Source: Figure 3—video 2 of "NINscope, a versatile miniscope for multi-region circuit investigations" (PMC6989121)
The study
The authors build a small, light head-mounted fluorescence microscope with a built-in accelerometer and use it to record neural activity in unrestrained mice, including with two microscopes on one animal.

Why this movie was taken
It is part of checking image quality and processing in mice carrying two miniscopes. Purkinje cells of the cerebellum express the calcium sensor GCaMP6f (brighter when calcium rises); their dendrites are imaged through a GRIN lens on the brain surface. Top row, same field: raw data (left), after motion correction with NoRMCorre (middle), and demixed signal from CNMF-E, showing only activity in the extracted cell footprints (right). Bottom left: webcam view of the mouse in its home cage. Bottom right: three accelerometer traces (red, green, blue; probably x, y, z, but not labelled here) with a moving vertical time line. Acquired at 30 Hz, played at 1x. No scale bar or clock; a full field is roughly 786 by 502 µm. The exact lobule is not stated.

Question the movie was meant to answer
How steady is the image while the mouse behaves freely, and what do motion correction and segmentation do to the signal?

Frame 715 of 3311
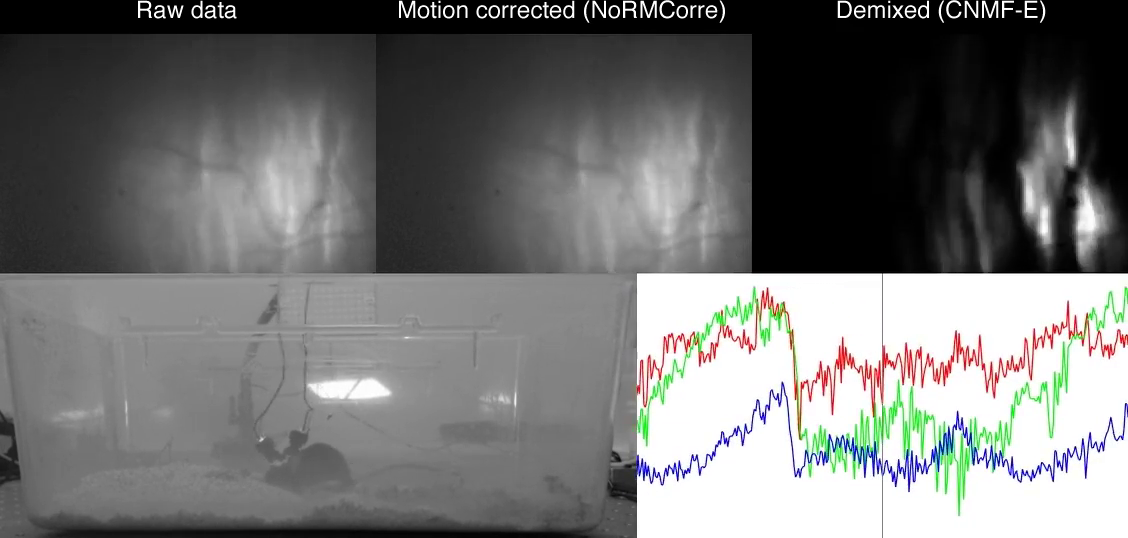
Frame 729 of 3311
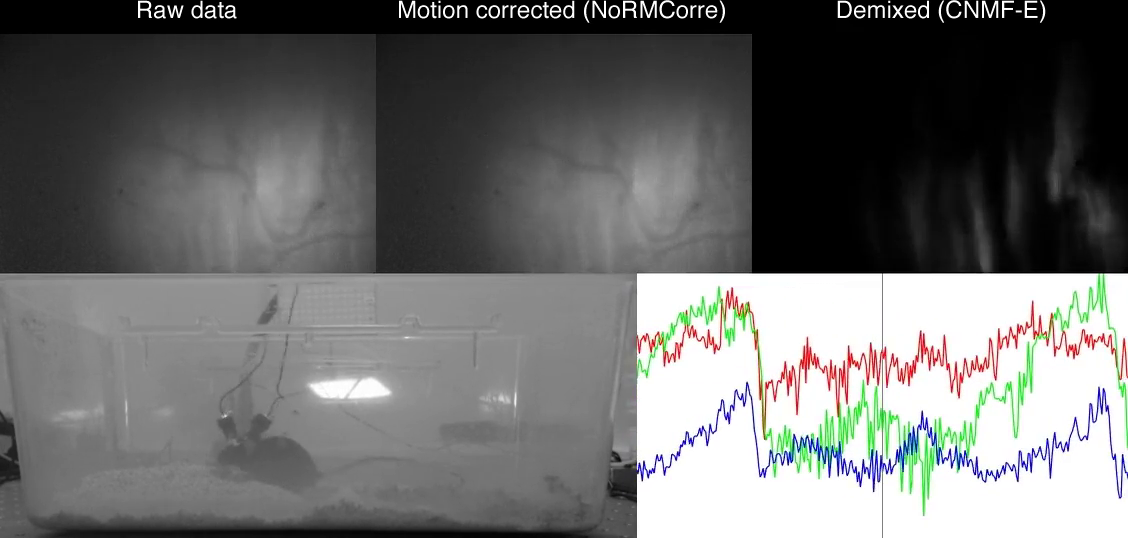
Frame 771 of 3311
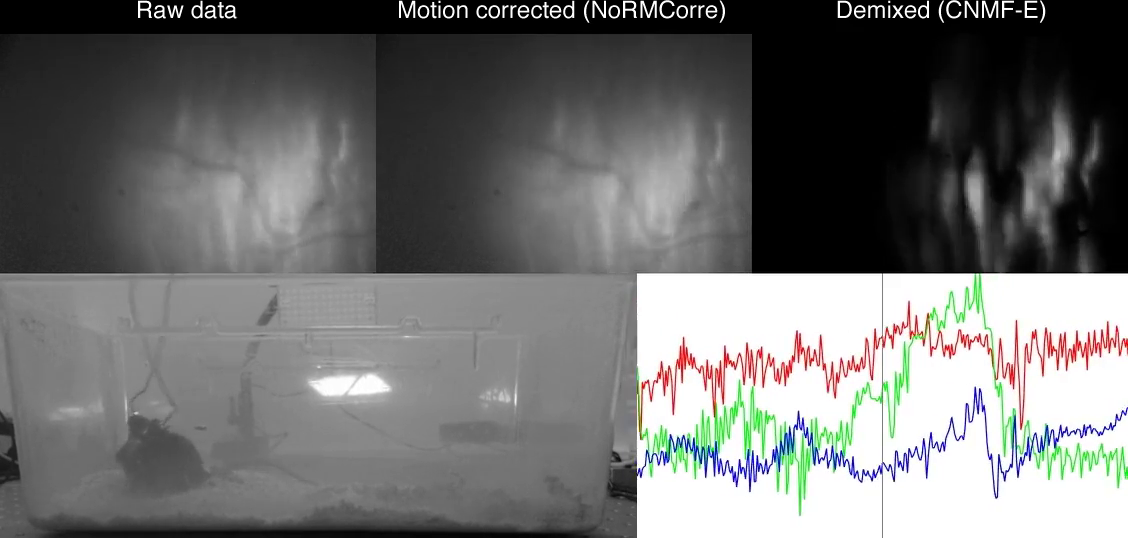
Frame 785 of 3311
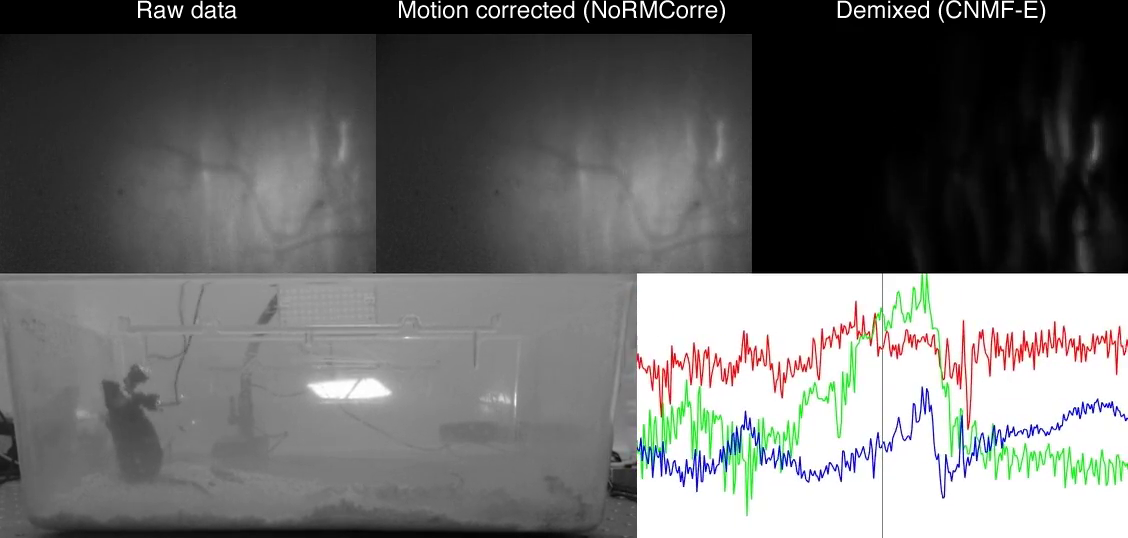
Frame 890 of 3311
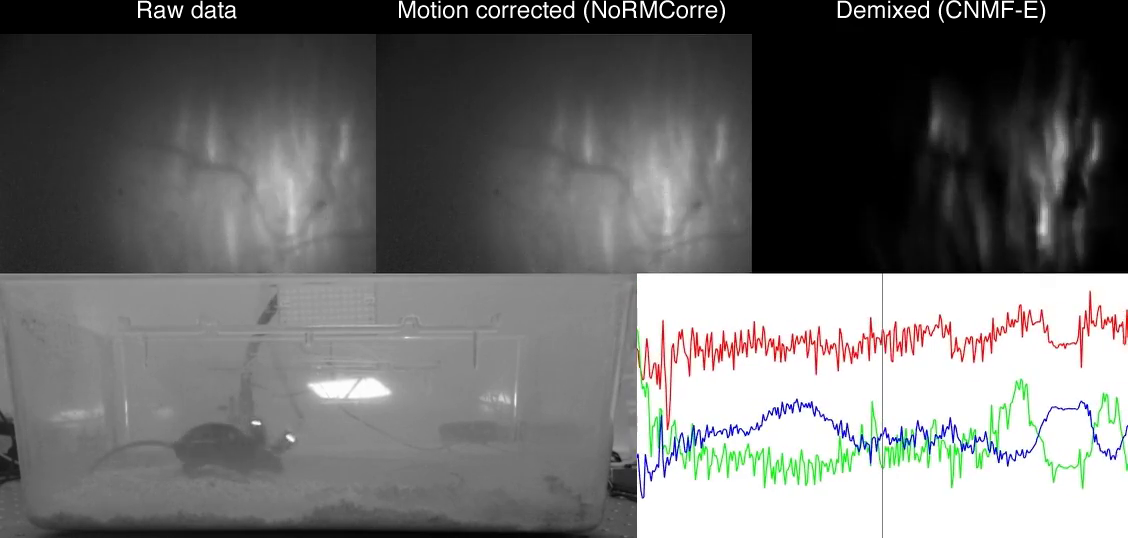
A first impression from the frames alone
The cluster keeps closer company with distant bands than with near neighbours. Seen: the cluster often flares with separate middle bands (1889, 2361, 3144), while the group across the gap has its own timing; at 715-729 it starts and ends differently. Earlier measurement gave higher covariation with middle bands (0.54) and bands about 270 µm away (0.44) than across the gap (0.27) or at the edge (0.16). Established: sagittal microzones share olivary input and can have sharp borders. Inference: a zone border may run near the gap, with cells on the cluster's side sharing input. Shared background or vessel absorption could also give this pattern.

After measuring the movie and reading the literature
Distant Purkinje bands co-vary; border not shown
In this one mouse movie, the bright cluster of Purkinje dendrites co-varies more with bands to its left than with equally distant dendrites across a vessel gap, but its nearest neighbours are still its closest partners and the movie cannot tell whether a zone border lies at the gap.

The two tests that would decide this, zebrin staining and olivary tracing in the same animal, cannot be run on a movie. What follows is about correlation only, in one recording.

The title does not hold as written. A cluster dendrite's closest partners are its neighbours (0.49 at 20-60 µm within the cluster, 0.36 across the gap), not distant bands (0.23 at 140-250 µm), and only 35 of 195 sites favour far over near. What does hold is narrower: at equal spacing of 140-250 µm, 21 of 22 testable cluster sites correlate better with the middle bands than across the gap; mean difference 0.12, CI 0.07-0.18. Sites overlap, so this is not 21 independent tests.

Is there a step at the gap? The evidence is split. Over 60-140 µm, 47 of 58 cluster sites favour their own side, and a movable-border regression has its most negative step at x=320-330. But the mean difference is about 0.04 with a bootstrap interval that touches zero in three of four runs, there is none at 100-140 µm, the dip is broad, and it is missing in the upper part of the corrected image. A vessel and weaker right-hand signals lie in the same place, and one gap cannot separate them.

Background matters. Removing the site mean abolishes the advantage and removing the first component reverses it, yet an equal-region common mode leaves it. I expected movement to be the shared signal. It is not shown: accelerometer and webcam explain 12.1% of population variance against up to 12.9% by chance, and removing them barely changes the result.

Named frames are mixed: 715 belongs to the far groups, 2359 mainly to the cluster, 3145 to cluster and middle, and 1891 shows the demixed panel disagreeing with the image.

A finer pattern is in the pixels. Far partners picked in the first half repeat in the second at 65 of 199 sites (null 5.2, max 13). Strips at x=280 and 228 stay linked after strict control (0.19, 0 of 123 shifts), but 280-170 does not clearly (8 of 123). The other two cerebellar movies also show far pairs above chance and the same fall with distance.

The paper does not plot position-dependent correlation in the passages and figures I saw. The nearest opened paper, PMC7773552, already shows alternating correlated stripes. Ordinary local synchrony plus a shared signal of untested cause is likeliest (about 50%); a zone border remains possible (about 25%). Interest is low.

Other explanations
1. Zone border near the gap, shared olivary input of cluster and middle (about 25%). The deciding tests, zebrin II staining and olivary tracing, cannot be run. Against: the step is broad in the regression (x 300-340), absent in the upper rows of the corrected panel, whose minimum is at x about 246, and absent at 100-140 µm. For: most negative step at x=320-330 (-0.13); demixed r across +/-15 px 0.13-0.16 at x=318-334 in the middle rows; 47 of 58 sites and 21 of 22 sites above; not removed by movement.

2. Vessel, field edge and CNMF-E allocation (about 20%). Against: the middle is weaker than the gap (SD 15.6 vs 18.3) yet correlates better, and the 280-228 link is in raw pixels. For: vessel near x=335; demixed and corrected traces agree poorly at three of 11 regions (r 0.33, 0.39, 0.23); mismatch at 1891. The step-follows-vessel alternative could not be separated: there is one gap and one vessel.

3. Ghost or motion (under 5%). No autocorrelation peak at 55 or 110 px; raw and corrected agree; 35 of 51 events at strip 170 occur without 280.

4. Filter side-lobes: explain negative near-neighbour values in band-passed data and part of the 280-228 link (0.43 down to 0.19).

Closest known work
Nearest: PMC7773552 (opened at passages). Crus I, two-photon, head-fixed: alternating parasagittal zones (1, 3, 5 task-responsive; 2, 4, 6 not) whose spontaneous correlations match. Same: separated bands behaving alike. Differs: task-driven, zones about 333 µm wide. Left as new: only one freely moving one-photon example of finer spacing.

PMC6844646 (opened at passages): climbing-fibre inputs follow aldolase C compartments; it reports synchrony confined to compartments laterally and crossing them medially, citing papers I did not read.
PMC10531405 (opened at passages): synchrony depends on geographic distance and separately on functional distance.
PMC3747314 (opened at passages): synchrony falls off within about 200 µm in control mice.
Abstracts only: PMC10942583 and PMC9811470 (miniscope cerebellum).

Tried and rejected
- Movement as the source of the shared signal: tested and not supported.
- The 'quiet half' line in a check is a coding slip: it reran all frames and is not a quiet-period test. I count it only as a repeat bootstrap.
- My earlier statement that 280-170 was suggestive: dropped after the matched null.
- Link 292-358 across the gap (band-pass r 0.43): vanished on partialling (0.05).
- Column dF/F without background removal: uninformative. A check site script crashed; numbers not used. A check ran out of memory.
- Not possible or not done: histology, tracing, full 30 Hz timing (every 6th frame kept), held-out test in other movies, Fig 3 video 1 and Fig 4-5 movies (the latter not cerebellar imaging).

